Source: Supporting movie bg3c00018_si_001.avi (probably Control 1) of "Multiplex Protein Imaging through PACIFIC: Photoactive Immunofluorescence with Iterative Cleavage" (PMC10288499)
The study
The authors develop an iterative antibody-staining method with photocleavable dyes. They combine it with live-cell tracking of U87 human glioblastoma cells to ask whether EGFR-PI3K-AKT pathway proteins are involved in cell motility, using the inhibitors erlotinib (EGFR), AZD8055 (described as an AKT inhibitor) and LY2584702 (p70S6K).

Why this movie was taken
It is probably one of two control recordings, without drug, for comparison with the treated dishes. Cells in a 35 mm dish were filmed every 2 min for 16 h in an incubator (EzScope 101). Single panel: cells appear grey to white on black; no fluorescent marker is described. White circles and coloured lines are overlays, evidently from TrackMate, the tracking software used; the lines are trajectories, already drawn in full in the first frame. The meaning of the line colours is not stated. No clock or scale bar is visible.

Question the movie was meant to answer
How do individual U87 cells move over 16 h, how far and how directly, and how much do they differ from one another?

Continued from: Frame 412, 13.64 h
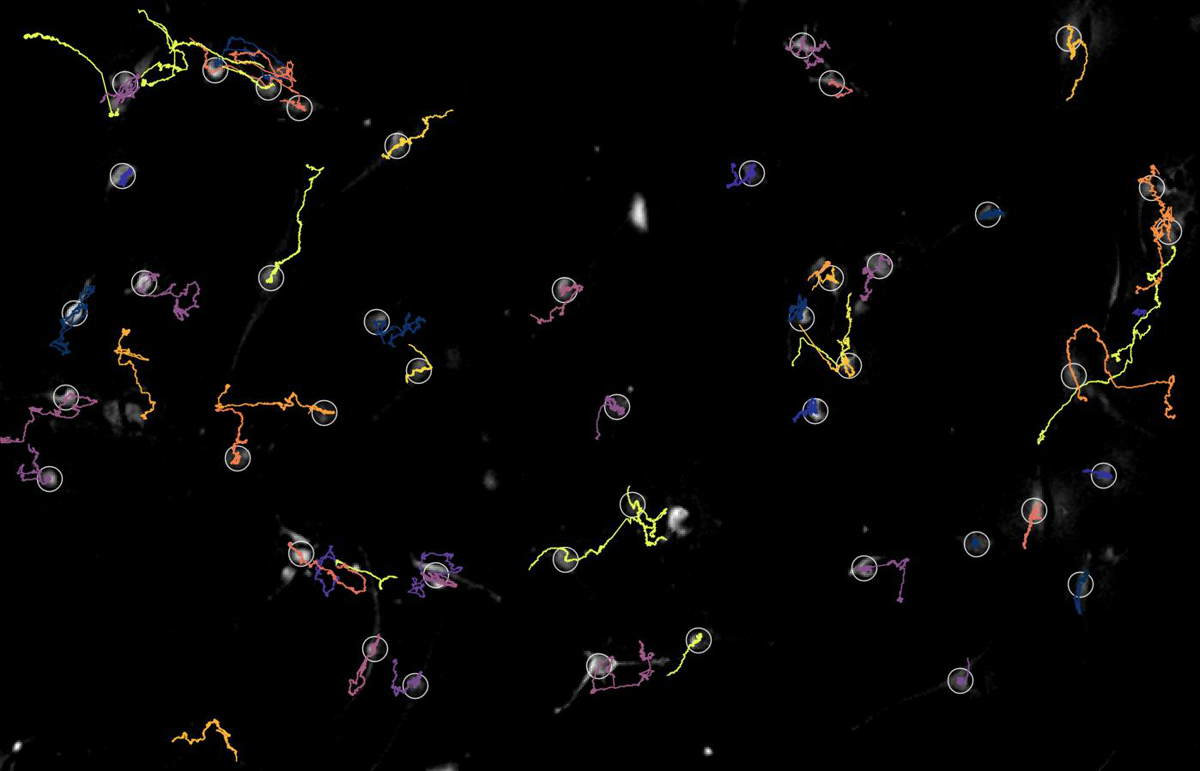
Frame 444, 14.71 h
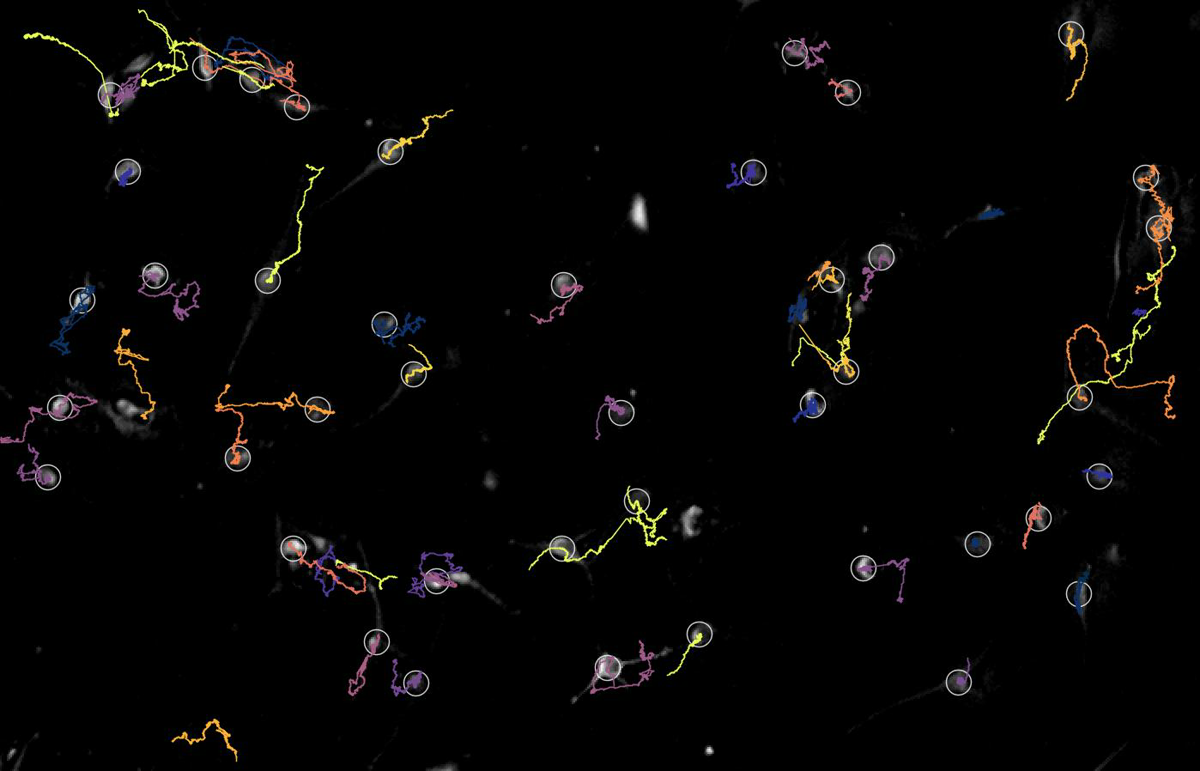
The lower-left group's elongated neighbour now seems to be loading material into its long process rather than crawling as a whole. The process thickens from about 14.2 h, and a compact bright body appears at its base by 14.5 h, while the tracked body stays almost still. Cytoplasm pulled toward a well-anchored process would look like this, but so would the second body seen earlier re-emerging.

The lower-central daughter with the thick process tests another front and abandons it. She brightens and raises a short upward protrusion around 14.1 to 14.3 h, her body rising less than half a body width, then loses it and settles back by 14.5 h. The protrusion probably failed to hold its adhesions.

The left-hand pair stops looking symmetrical: one body contracts into a bright, compact rod by 14.6 h while the other flattens beside it, so the two sisters grip the dish differently.

Above the lower-central pair, the notched body dims into a crescent without dividing, so approaching mitosis now looks less likely. On the right, a veiled cell draws in its margins and is compact by about 14.4 h. Two right-hand tracks break beside still-visible material, suggesting detection loss.

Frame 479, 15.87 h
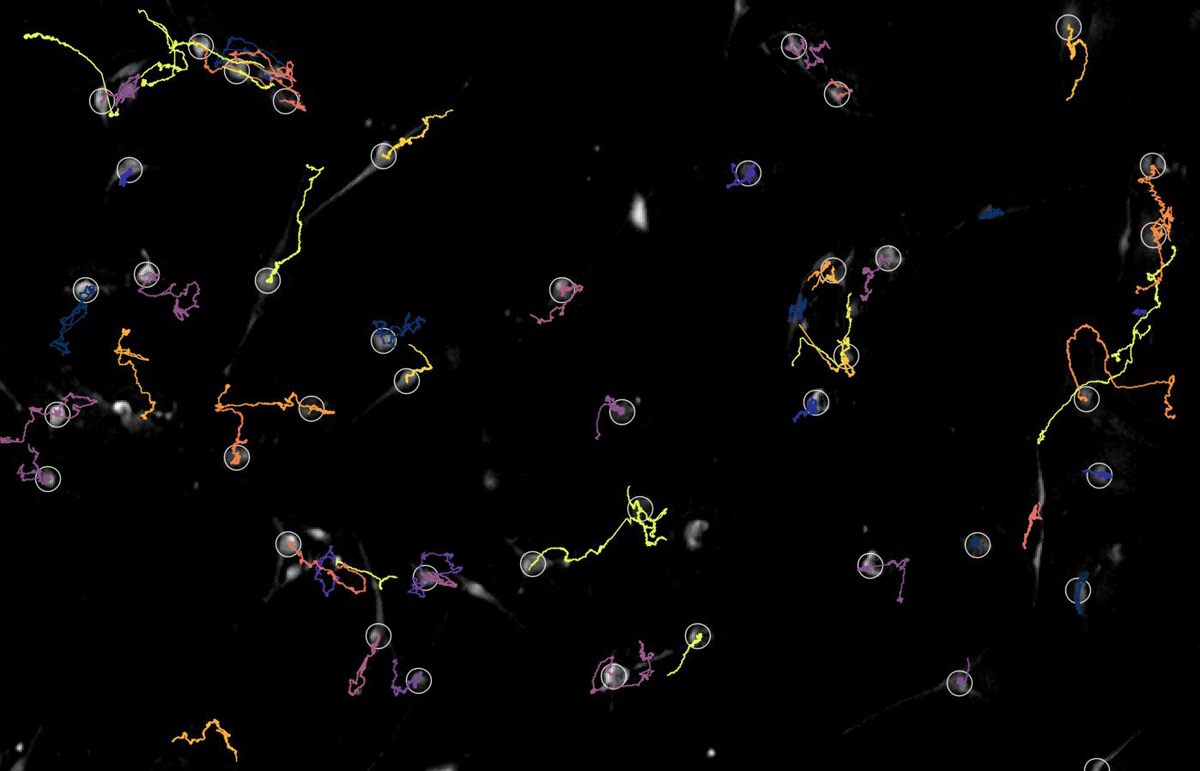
The compact right-hand cell probably divides. It stays compact and becomes notched by 14.9 h, lengthens from 15.0 h, and by about 15.3 h consists of two tapered masses drawn out in opposite directions along one line. By 15.87 h they lie two to three body widths apart, joined only by a thin strand. Two daughters re-spreading on a stretched bridge would look like this; one very long bipolar cell, or two touching cells parting, is less likely but not excluded. The tracker loses the cell at 15.44 h because no single body remains.

Two cells, rather than cytoplasm loading into a process, now best explain the lower-left group's elongated neighbour. The compact body slides outward along the process in small, steady steps while the tracked body shifts slightly the other way, widening the gap. The long process ahead of the outer body probably supplies its traction. In the lower-left group itself, three bright bodies draw clearly apart again from about 15.1 h, so it is several cells, not one branched cell.

The outgoing partner above the lower-central pair glides just over a body width further, trailing a tapered strand, so its front has stayed dominant. Most other cells barely travel, leaving motility strongly uneven.

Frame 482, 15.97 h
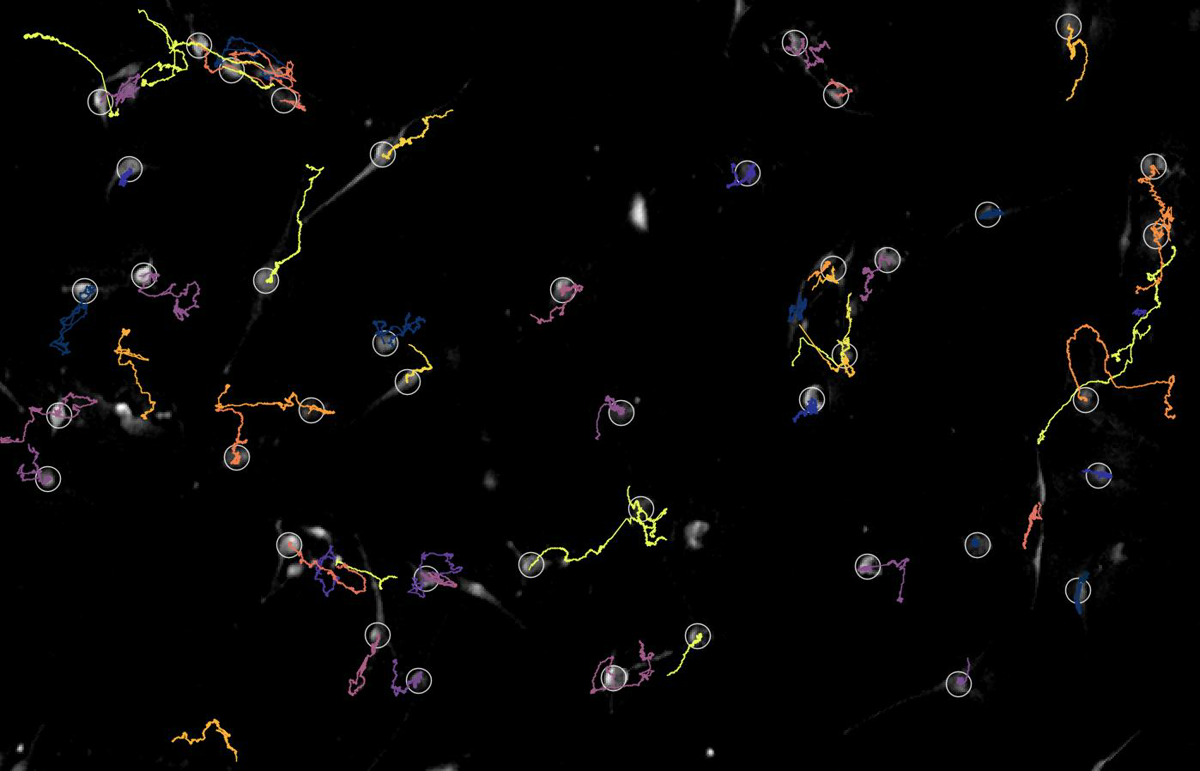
The cells barely crawl in these last six minutes, as expected when a body takes tens of minutes or more to move one width. Most shift by less than a small fraction of a body width, no more than the flicker between neighbouring frames, and none rounds up or detaches. Actin and adhesions are presumably still turning over, but too little to carry the bodies visibly.

The two tapered right-hand masses stay far apart and the strand between them is now very thin, which fits sisters on a late bridge better than one elongated cell. A circle returns briefly on the upper mass and disappears while the material stays put, so detection is failing, not the cell.

Overall, these cells differ widely: a few held one front and travelled far, while many repeatedly protruded, retracted and stayed near their starting points.

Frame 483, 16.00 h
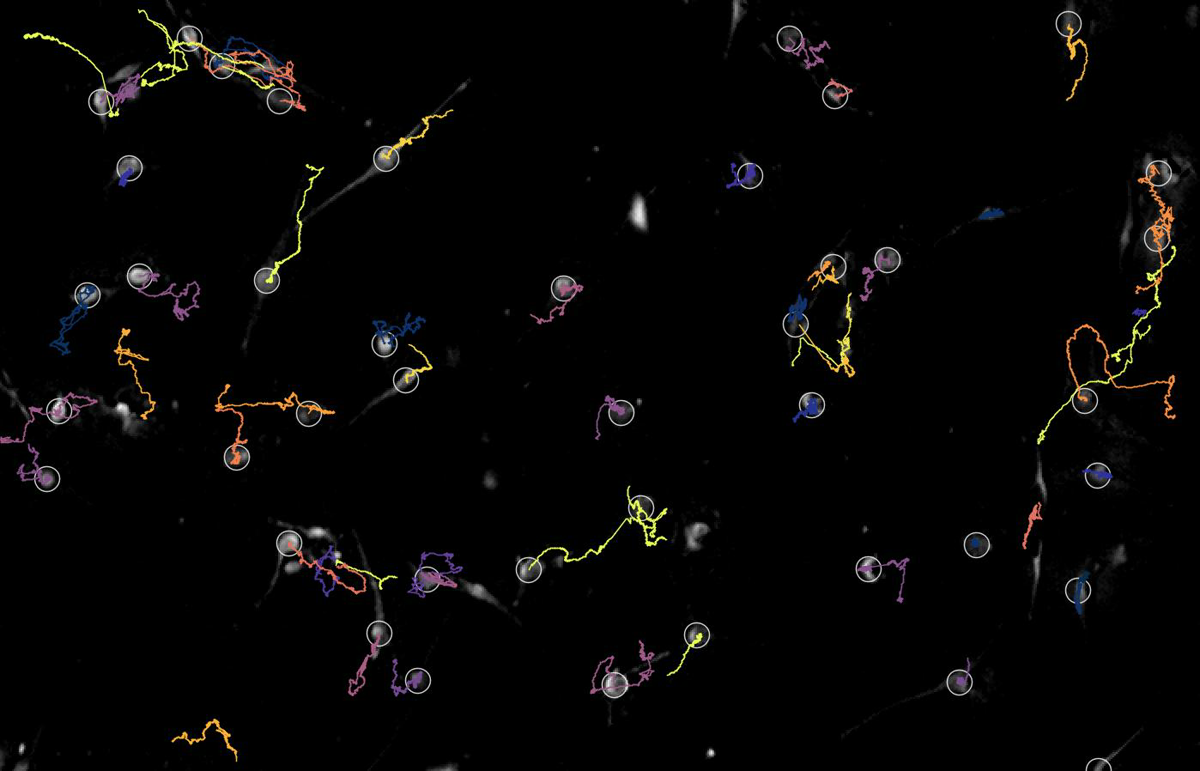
The cells do not visibly change how they move in these last two minutes, too short a time for adhesion turnover and contraction to carry a body far. Small shifts across the dish stay within frame-to-frame jitter, and no cell rounds or furrows. The two right-hand masses now show a dark gap where the strand ran, so separation of sisters is the likelier reading, though a strand too thin to see may remain.

The one large apparent move, in the right-central group, is probably not migration. A track steps about two body widths to a second faint body, while faint material remains where it had been. Crawling cells here usually need tens of minutes or more per body width, so the link has probably switched between neighbours or parts of one dim, spread cell. The straight segment in that path should therefore not count as persistent travel, which qualifies my opening reading of straight paths as stable fronts. A thin spindle nearby also loses its circle while staying in place.

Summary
U87 cells crawl by extending a protrusion, gripping through adhesions and contracting the body forward; EGFR-PI3K signalling is known to feed this machinery, but no signalling or adhesion is visible here. A few cells held one front. The right-hand veiled cell went furthest, about six body widths up and right from 1.3 to 5.2 h and more slowly after; the upper-left descender covered four to five, about three of them between 2.4 and 7 h. Many others extended and withdrew processes yet stayed near their starting points.

Division repeatedly interrupted crawling. The T-path cell rounded by 2.4 h and was two bodies by 3.35 h; their strand thinned to a persistent bead by about 6.5 h. The lower-central cell rounded from 7.7 h, split by 9.46 h, and its daughters moved apart by 10.49 h. Rounding or compaction followed by splitting makes division probable in at least six more places: the left-hand and left-of-centre cells (both lobed at 5.8 h), the upper-left group (two by 6.9 h), the cluster above the lower-central cell (lobed at 7.4 h), the lower-left group (two by 8.5 h), the upper edge (two by 11.35 h) and the right (from 15.0 h). One upper-left cell instead let go and re-spread. Loose bodies drifted in fluid near 4 and 5.5 h.

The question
The movie answers this partly. Motility is strongly uneven: the upper-left descender moved far and nearly straight (0.00, 4.18, 7.90 h) and then almost stopped (12.68, 16.00 h), while several cells ended within about half a body width of their start. Another right-hand cell crawled persistently but curved, so its path is about three times its net displacement (0.00 to 16.00 h). Directness therefore varies between cells and over time within one cell. Exact speeds cannot be given without a scale bar. Lost detections, probable neighbour switches, divisions and touching cells also distort some tracks. One presumed control cannot show whether the EGFR-PI3K-AKT pathway matters.

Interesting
1. Protrusion is often decoupled from transport: cells grew and withdrew long processes without following them (7.37, 9.63, 14.71 h). Adhesion or contraction may limit travel more than protrusion does. I am fairly confident of the pattern, not its cause. Image F-actin and paxillin live, with traction force microscopy.

2. Sister cells behave differently. After division, the right T-path daughter travelled over three body widths outward and then backtracked about one, while her sister settled near the end of the downward arm after about 8 h. From the cluster above the lower-central pair, one body left steadily while the other stayed. Unequal inheritance, local contacts or chance could explain this; a few families cannot decide. Track many sister pairs against unrelated pairs, then stain them for pathway proteins.

3. Cells carry more long, thin processes late: their detectable total length after 14 h is roughly one and a half to two times that at 0.00 h, after a dip near 4 h. Continued spreading after plating, or changing medium, could cause this. I am moderately sure, since focus affects faint processes. Vary time since plating and refresh medium, using a membrane label.

